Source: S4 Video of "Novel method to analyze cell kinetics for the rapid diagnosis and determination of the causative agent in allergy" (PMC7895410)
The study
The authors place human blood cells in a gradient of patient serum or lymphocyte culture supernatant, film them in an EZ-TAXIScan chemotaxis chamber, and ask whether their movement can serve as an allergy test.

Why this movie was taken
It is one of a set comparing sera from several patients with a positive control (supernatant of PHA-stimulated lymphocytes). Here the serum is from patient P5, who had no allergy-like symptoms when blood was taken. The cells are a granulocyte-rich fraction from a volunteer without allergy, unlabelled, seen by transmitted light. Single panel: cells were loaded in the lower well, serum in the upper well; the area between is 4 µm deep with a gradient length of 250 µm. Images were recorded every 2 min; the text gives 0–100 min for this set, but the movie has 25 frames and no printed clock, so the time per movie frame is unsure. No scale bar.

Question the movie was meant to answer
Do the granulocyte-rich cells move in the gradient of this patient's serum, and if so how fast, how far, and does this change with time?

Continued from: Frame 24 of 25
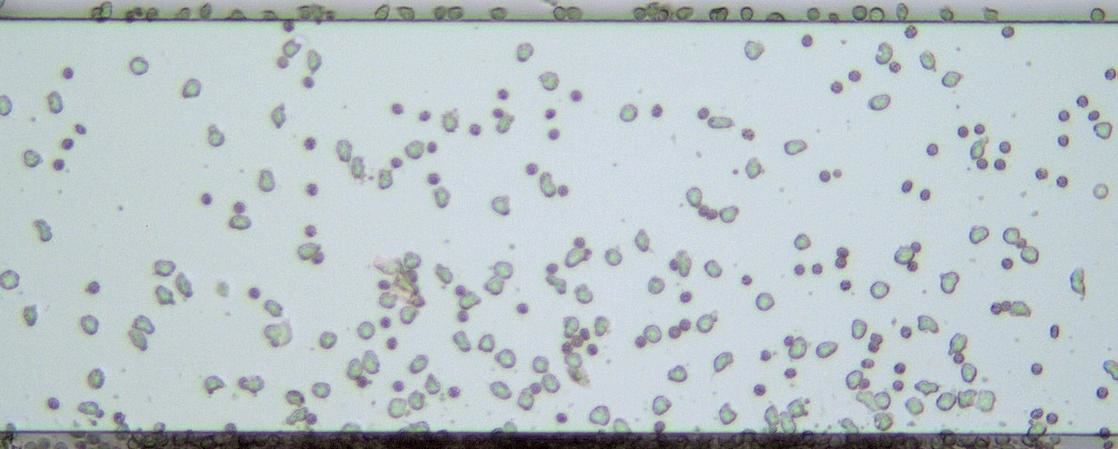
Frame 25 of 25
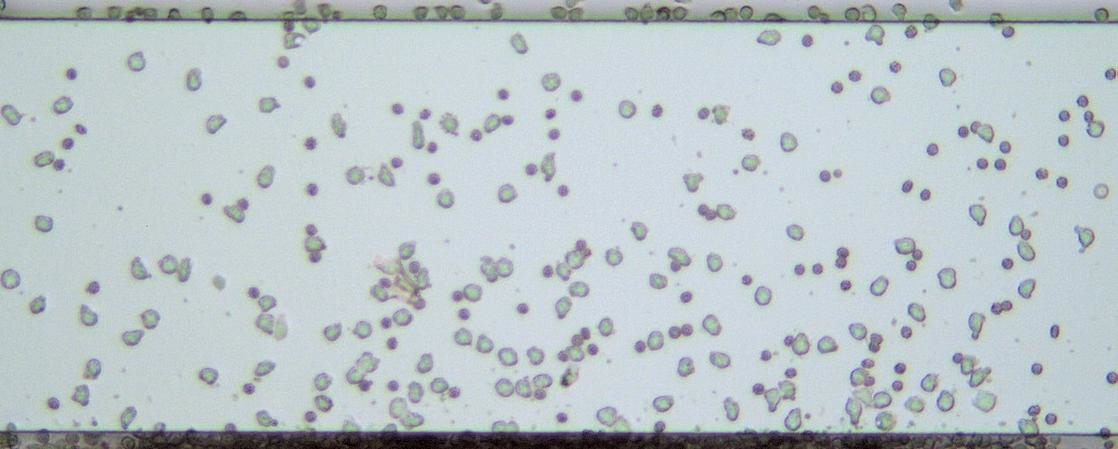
The granulocytes have largely slowed by the end: serum from this symptom-free patient drew cells across throughout, but the typical cell beyond the lower third now gains only about 3 µm per step, against about 50 µm for the first leaders. The quarter nearest the serum keeps about seventeen cells, most of them rounded with no obvious uropod. The fast elongated cell in the lower half gains another 27 µm or so, reaching mid-terrace with a broader body and two thin processes, so rapid crawling remains possible. Falling gradient or receptor desensitisation could quiet the majority, while priming or polarity may decide which cells still move.

One granulocyte draws away from two red cells that stay fixed; another displaces a red cell about 6 µm toward the serum.

The granulocyte overlapping the larger pale body now lies beside it, so crawling over fits better than the engulfment I considered. The smaller pale body advances another 3–4 µm, still unpushed, extending a slow, directed path that began near the entry well before this frame.

The bias toward serum suggests chemotaxis, but without uniform-serum and serum-free controls, stimulated random crawling may contribute, and this movement alone cannot indicate allergy.

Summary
Granulocytes sense attractants through surface receptors, build actin at a leading front and use myosin to retract a trailing uropod. At frame 1, only about a dozen lay at the cell-well edge. By frame 4, about sixty to seventy were on the terrace; the leaders advanced roughly 50 µm per frame, and the first probably completed the crossing by frame 6. About five cells sat at the serum edge by frame 8, and they accumulated there to the end. After that the response wound down: cells beyond the lower third typically gained about 12–21 µm per frame at frames 6–10, about 6 µm at frames 12–17 and only about 3 µm at frames 20–25, with a few fast exceptions. Isolated granulocytes rounded up as they slowed, from about 1.4 to 1.2 times as long as wide. Entry came as a strong first wave, a lull at frames 5–7, then a slower supply that kept filling the terrace. The small round cells, probably red cells, typically shifted less than 1 µm per frame, which argues against flow. Frame 25 corresponds to about 48 min at 2 min per frame, or about 96 min if the movie spans the stated 0–100 min.

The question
Yes, the granulocytes move toward this patient's serum, and many cover the full 250 µm. Leaders travel about 50 µm per frame (frames 3–5), roughly 12–25 µm/min for 2–4 min frames. The typical later cell falls to about 6 µm (1.5–3 µm/min) by mid-movie and about 3 µm (roughly 1 µm/min) at the end, although one still gains 27 µm at frame 25. The pace therefore keeps falling and does not level off at a useful speed, while some crossing continues.

The companion movies for PHA supernatant, P3 and P4 also slow, so the decline is not special to this serum. P3 serum draws far more cells, and the PHA terrace ends far more crowded, although its front arrives later than here. The movie answers partly: movement, distance and slowing are clear, but absolute speed depends on the uncertain interval. Without uniform-serum and serum-free controls, it cannot separate chemotaxis from stimulated crawling, or diagnose allergy.

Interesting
1. The population slows and rounds up together (frames 6–25), while a few elongated cells stay fast and round neighbours stall. I am confident of the trend, not its cause: a decaying gradient, receptor desensitisation and early exit of the quickest cells all fit. A dye of similar size to follow the gradient, fresh serum added late, and actin imaging would separate these.

2. Granulocytes gather round a pale, thinly spread cell at the entry and later disperse, leaving it behind (frames 6–19). In other work neutrophils swarm toward damaged cells using LTB4 and other signals (PMC9038224). I am confident of the gathering, but crowding could also produce it. A viability dye and blocking the LTB4 receptor BLT1 would test this.

3. Two pale, thin bodies travel toward the serum unpushed, the small one at about 5–6 µm per frame on average from frame 14 to the end, while red cells beside them stay fixed. They might be crawling, thinly spread granulocytes or nucleus-free fragments. Self-propelled motion is likely; their identity is unknown. DNA and membrane dyes and an actin inhibitor would test this.

